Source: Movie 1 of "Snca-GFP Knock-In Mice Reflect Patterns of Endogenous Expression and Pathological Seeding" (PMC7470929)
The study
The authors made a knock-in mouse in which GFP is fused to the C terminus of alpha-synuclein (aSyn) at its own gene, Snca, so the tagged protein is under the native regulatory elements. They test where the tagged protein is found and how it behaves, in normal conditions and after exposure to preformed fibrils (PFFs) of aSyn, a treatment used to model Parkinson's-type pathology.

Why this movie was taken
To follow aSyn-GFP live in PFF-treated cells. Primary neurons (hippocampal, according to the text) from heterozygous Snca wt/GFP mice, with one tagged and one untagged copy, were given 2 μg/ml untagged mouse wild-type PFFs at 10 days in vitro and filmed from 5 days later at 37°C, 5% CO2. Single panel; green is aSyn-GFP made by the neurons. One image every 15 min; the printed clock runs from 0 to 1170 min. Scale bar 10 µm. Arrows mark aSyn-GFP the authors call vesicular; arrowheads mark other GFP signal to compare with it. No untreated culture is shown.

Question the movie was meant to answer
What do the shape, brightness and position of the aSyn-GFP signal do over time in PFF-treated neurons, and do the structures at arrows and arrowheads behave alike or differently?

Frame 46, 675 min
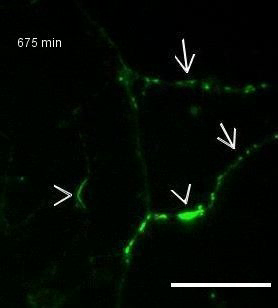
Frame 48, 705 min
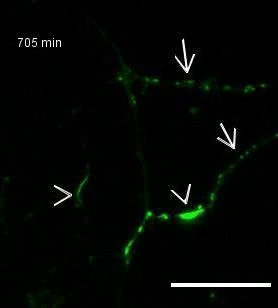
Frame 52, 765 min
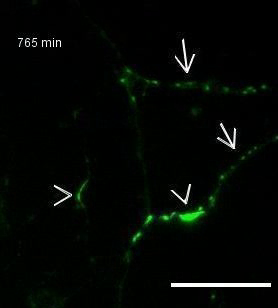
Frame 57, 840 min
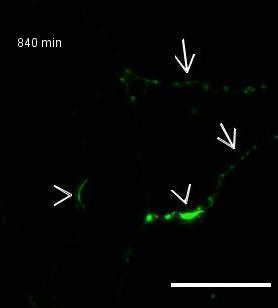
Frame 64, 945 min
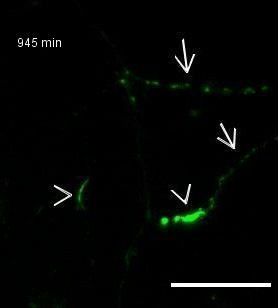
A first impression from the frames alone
After hours of back-and-forth jostling, several bright bodies switch to one-way convergence and empty their stretch of axon. Frames show: bodies drift only about 2 µm toward the bend in 12 h. From about 705 min they advance together, pack into one body at the bend by 840 min, pass it at 885-900 min and stop short of the spindle. Only faint signal remains behind. Inference: several pieces changing to one direction together suggests linked cargo, a change in net motor balance, or moving axoplasm. The result is a transport-built accumulation that in a fixed sample could be mistaken for local fibril growth.

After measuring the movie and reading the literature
Bright synuclein clumps are swept together along a neurite
In one fibril-treated neurite, in one movie, three bright alpha-synuclein clumps that had crept for 12 hours were gathered, far end first, towards a large aggregate within about 4 hours; whether cargo was moved or the nerve process pulled back cannot be told from this movie.

What is not known comes first. This is one event in one neurite in one movie, without an untreated control, a membrane marker or a soma in view. The cause and the direction relative to the soma are untested, and the pixel test that might have separated the leading causes did not do so.

What is seen is clear. Below and left of the arrowheaded spindle lies a string of bright alpha-synuclein-GFP bodies. Landmarks elsewhere in the field do not move. The trailing edge of the string gained 1.0 µm in frames 13-48, with 15 forward and 11 backward steps, then 5.55 µm in frames 48-63 with one backward step; the best earlier window of similar length gained 1.35 µm. The rear and middle peaks add up in the body at the bend, and the sum of string plus spindle is steady to about 5% over frames 33-63. Existing material was therefore probably gathered, not replaced by local growth. The emptied oblique stretch lost more than ten-fold in ridge signal (1.68 to 0.105) while a crossing neurite hardly changed (0.22 to 0.18). A field-wide dimming at frames 56-57 exaggerates the loss by eye.

The first reading needs two corrections. Motion before the switch was already biased toward the spindle by about 2.3 µm in 12 h. And the bodies did not set off together: the rear one travelled about 4 µm in two hours while the peak at the bend stayed in place; the merged mass then waited about an hour, jumped 1.3 µm in one interval and crept on. This sequential pile-up speaks against one switch of linked cargo.

Two causes remain level. Shortening of the bright branch fits the far-end-first order, the halt and release at a crossing neurite, and the hooked link near the spindle. Transport in an intact, dim neurite fits equally. The ridge between bend and body is detectable in 2 of 15 late frames, against 14 of 15 in controls, but it fell 3-fold while the control right of the spindle fell 2.3-fold, and it ends as bright as a neurite that is plainly still there. The body's sideways shift is within the wander of controls.

The passages read of the source paper mention only atypical motility and altered trafficking, and none of the figures opened shows this event. The nearest paper opened, PMC12009960, shows moving seeds accumulating at swellings in neurites; axon-first spread is also published. What is left is a single live example with neuron-made protein, useful as a caution that an inclusion may enlarge by gathering.

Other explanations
(1) Transport of inclusions or organelles in an intact neurite with changed net drive (about 38%). For: discrete bodies; steady summed signal; faint signal persists in the oblique segment (ridge 0.105) and possibly in the gap (0.07). Against: strictly sequential pile-up and a net rate of only 2 µm/h; but motor runs between 15-min frames are invisible, so the slow average does not rule motors out. (2) Axoplasmic or cytoskeletal flow (about 10%). For: slow, directed. Against: bodies move at different times; beads beyond the spindle barely move. (3) Physically linked cargo switching in unison (about 4%). Against: the peak at the bend stayed put about 2 h while the rear advanced. (4) Loss in place plus local growth (about 7%). Against: continuous tracks, additive peaks, steady sum; photoconversion not done. (5) Drift, focus or display scaling as cause of the motion (about 3%). Against: static landmarks. These do exaggerate the emptying.

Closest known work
Nearest: PMC12009960 (opened): ATTO-labelled PFFs in human neurons at 15-min and 5-s intervals; most puncta stationary, some retrograde at 1.11 µm/s; some places accumulate following puncta and swell; others reach somas. Same: live, transport-built accumulation along a neurite. Differs: tracks added seeds, not neuron-made aSyn-GFP; no sequential pile-up of pre-existing large bodies in the passages read.
PMC7456087 (opened): in vivo A53T SynGFP after PFF; aggregate in axon first in 555/703 cells, in both at first sight in 148, soma first in 0; read as retrograde spread. Same: seeded SynGFP followed live. Differs: overexpressed mutant, no merger of bodies described there.
PMC8782830 (opened): fixed series, pSyn from presynapse to axon to cell body, transport inferred.
PMC9953613 (opened): fixed tissue; Lewy neurites fragmented and curled by 6 months, read as oligodendrocyte pruning.
PMC4650722 (opened): aSyn overexpression slows vesicle transport and speeds axon degeneration after crush; no PFF.
PMC13353426 (opened): passages cover live PFF uptake only.
PMC9635824 (abstract only): dynein-driven microtubule retrograde flow, a lead for rival 2.
Left as new: one live example of separate neuron-made, endogenous-level aSyn-GFP bodies piling up sequentially over about 4 h. A 2014 paper recalled from memory on axonal aggregates and endosome transport was not found or not open, so absence in print is not shown.

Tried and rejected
Drift as cause of motion (rejected). Display rescaling as cause of the emptying (real at frames 56-57, insufficient after normalisation). Synchronous start (rejected). Loss plus local growth (disfavoured). Sideways displacement of the body as proof of retraction (tested, withdrawn: controls wander as much). Missing gap ridge as proof of retraction (tested, weak: control fell 2.3-fold against 3-fold). Saturation: spindle maxima 239-251 with few pixels near maximum, but JPEG-like compression, black clipping and possible non-linear display make sums approximate. No soma identified, so retrograde or anterograde cannot be assigned.

